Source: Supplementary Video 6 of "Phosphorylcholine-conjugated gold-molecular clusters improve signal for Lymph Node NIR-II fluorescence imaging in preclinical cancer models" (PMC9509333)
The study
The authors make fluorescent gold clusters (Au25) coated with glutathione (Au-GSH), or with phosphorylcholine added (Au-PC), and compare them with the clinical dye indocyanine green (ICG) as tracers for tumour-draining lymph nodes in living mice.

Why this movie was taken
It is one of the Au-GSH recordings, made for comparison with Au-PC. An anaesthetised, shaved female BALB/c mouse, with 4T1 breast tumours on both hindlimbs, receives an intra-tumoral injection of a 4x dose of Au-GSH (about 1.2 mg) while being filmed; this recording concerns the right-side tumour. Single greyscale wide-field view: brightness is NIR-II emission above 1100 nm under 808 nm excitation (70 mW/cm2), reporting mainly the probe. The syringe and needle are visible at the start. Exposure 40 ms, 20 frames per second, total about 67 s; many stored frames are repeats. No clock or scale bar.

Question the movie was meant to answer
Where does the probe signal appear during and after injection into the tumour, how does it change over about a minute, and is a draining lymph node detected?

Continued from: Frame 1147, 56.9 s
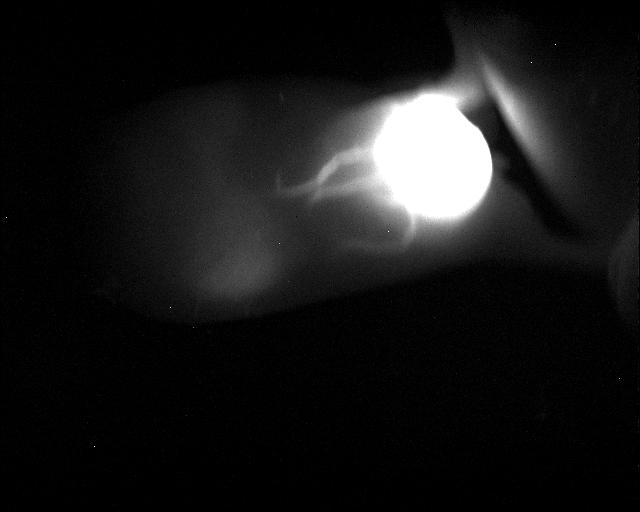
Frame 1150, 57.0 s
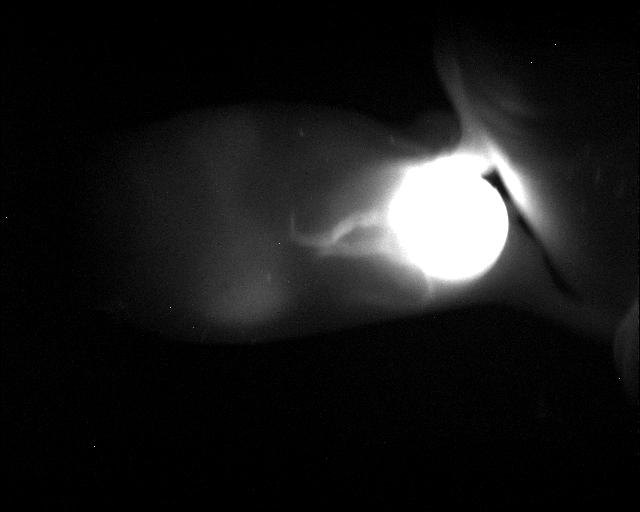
The tumour's drainage cannot have changed much in 0.1 s; the body is rolling, and the new angle changes which outlets can be seen. The third channel, a full headward arc at 56.9 s, shortens to little more than a stub at the tumour's back side as that surface turns away, so it is foreshortened or blurred rather than emptied. The mid-trunk patch dims and spreads slightly in the same roll, which suggests that at least part of its earlier brightening came from viewing angle rather than probe accumulating in the kidney.

The two flank channels stay filled. They look as if they meet near the side branch, but both are blurred by the movement, so this view cannot show whether they join. Beyond the branch the main channel remains empty.

The bright strip across the dark gap beside the depot lies on the rounded object holding the limb, so it is probably the handler's hand lit by the depot, not skin and not a newly filled vessel. The candidate node cannot be identified here.

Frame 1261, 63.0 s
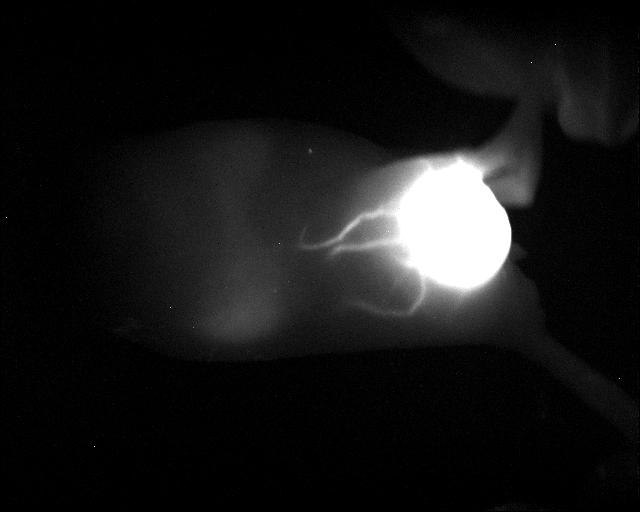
The tumour still holds a saturated depot, and its marginal vessels stay filled without visibly advancing. Once the body settles, the flank channels sharpen and the third channel shows its full headward arc again, confirming that blur and viewing angle, not dilation or emptying, had changed them.

The sharper view argues against a simple merger. At 60-61 s the second channel tapers to a tip with a clear gap before the main one, so their meeting in the blurred view was probably only apparent. A dim or deeper link remains possible. The main channel still stops at its side branch, with no refilling beyond.

Pulling the limb exposes fine lines on the tumour's thigh side, but the candidate node is not identifiable from this flank view; depot glare or overlying tissue may hide it. The mid-trunk patch brightens, then dims as posture changes, so it gives no measure of kidney uptake. The bright strip beside the tumour leaves with the handler's hand by 58.0 s, as expected if the depot was merely lighting it.

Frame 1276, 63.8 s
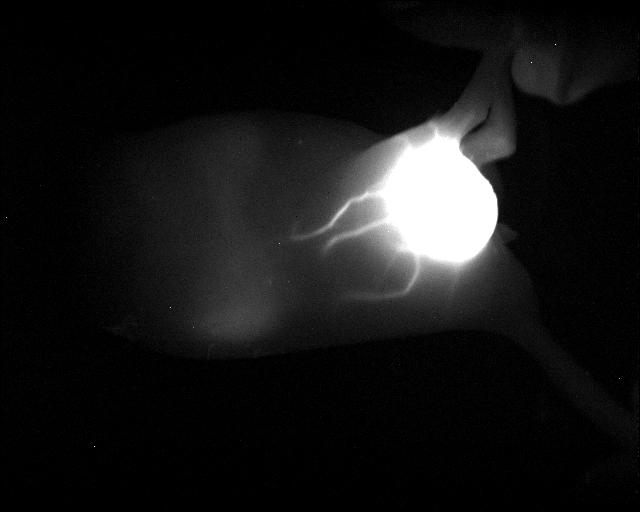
The tumour's drainage shows no measurable change in these 0.8 s. The handler moves the held limb one way and then back, carrying the saturated depot with it, and the filled vessels swing as attached parts of the skin: their roots shift with the tumour while their far ends move much less. The channels' lengths and order of brightness persist, so this tugging does not visibly push a new front of probe onward. Steady flow through vessels that are already filled would not show.

By 63.8 s the skin is drawn so that the second channel's tip bends away from the main one across a clear dark gap. This again argues against a simple merger; the second channel probably dives or simply stops filling there. The main channel's side branch looks fainter, more likely from the changed angle than from emptying, and the vessel beyond stays dark.

Short, faint lines also fan out beside the third channel's root, perhaps small marginal vessels, although depot glare could contribute. The mid-trunk patch persists, and the candidate node still cannot be identified.

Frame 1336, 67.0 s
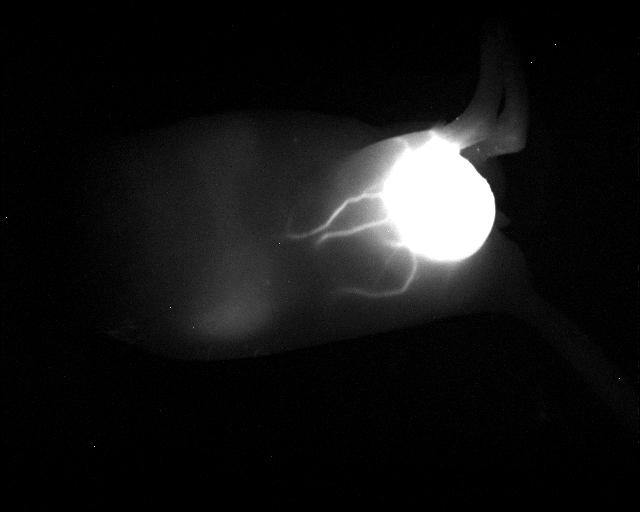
The tumour is left undisturbed at last, and its outlets have reached a steady appearance. The handler lets go of the limb by 64.9 s, and over the next two seconds of near stillness the flank channels and the third channel keep their length, their order of brightness and nearly constant contrast. No new vessel is filling, but constant brightness does not mean stalled drainage, since steady flow of evenly labelled fluid would look the same.

The main channel's side branch is clearer at 64.3 s and still faintly present at 67.0 s, supporting a change of angle rather than emptying. The second channel's tip returns close to the main one as the skin relaxes, so the wide gap at 63.8 s was partly skin tension, though a small gap is still seen.

After about a minute, the saturated tumour depot hides any loss of probe. The mid-trunk patch persists, still probably kidney. The groin candidate is not visible from this flank, so its absence now says little, and the movie leaves one probable but unconfirmed draining node.

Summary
The tumour behaved as a pressurised reservoir that drained through vessels at its margin. In solid tumours generally, dense matrix and compressed internal lymphatics direct outflow to the edge. Injected Au-GSH saturated the tumour between about 0.5 and 2.0 s, showed a fine streak at the back-side margin from about 2 s, leaked at the thigh side by 3.4 s, and entered a narrow flank channel from about 5.7 s. That channel reached the headward limit of the lit field by about 10.6 s, just after the needle came out, so its true end was never seen. A second channel filled alongside, and a third on the tumour's back side was clear by 41.4 s. From about 22 s the main channel cleared, midsection first and then the far end, and by 33 s little remained beyond a side branch. A mid-trunk patch under the back, probably the right kidney, emerged from about 12 s, and a belly-side glow, perhaps liver or bowel, joined it by about 20 s; both suggest early blood entry. In a belly-up view at 46-53 s a soft focus appeared at the groin. Later changes mostly reflected handling and covering. By 67.0 s the tumour was still saturated and the remaining channels looked steady.

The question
The movie answers partly. It clearly shows where the signal goes: into the tumour first (0.5-2.0 s), then the main flank channel (5.7-10.6 s; still long at 24.6 s, shortened by 33.0 s), two further channels, and diffuse trunk signal. It gives one probable draining node, a soft focus at the groin, headward of the tumour, with thin thigh vessels ending just short of it (clearest at 48.0-48.6 s, weaker at 51.2-52.8 s after the skin was wiped). The inguinal node lies on the medial thigh route in BALB/c mice (PMC5935665), and the companion Au-PC recording, in the same view, shows a round focus at this site with a vessel running directly into it. Here the link and any filling are not seen, so the node is not confirmed. Saturation hides probe loss, glare could hide a node beside the tumour, and the axilla lies outside the lit field.

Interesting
First, the main channel cleared from the side branch toward the armpit while the part near the tumour stayed bright, so fluid was still moving headward after the injection. A lymphatic could have pumped probe onward, or a vein could have washed it out with unlabelled blood entering near the branch. I am confident of the clearing and its order, not the cause. Injecting a spectrally separate blood tracer and staining the vessel for LYVE-1, PROX1 and smooth muscle would separate these.

Second, the mid-trunk patch appeared within seconds of injection and stayed lit when the tumour was covered (43.5 and 45.0 s). The headward trunk also stayed several times brighter than before injection, so this light is not just scatter. Rapid escape into blood is likely but unproven; intravenous glutathione-gold clusters reach the renal cortex at once (PMC13220870). Timed blood sampling, gold measurement in excised kidneys and liver, and imaging with the tumour shielded throughout would test it.

Third, the flank channel filled rapidly during infusion, so this route may partly reflect injection pressure rather than resting drainage; I am moderately sure. Slow, pressure-monitored infusion at several volumes, with the axilla lit, unsaturated imaging and node dissection, would show which vessels drain normally and whether the groin focus is a node.

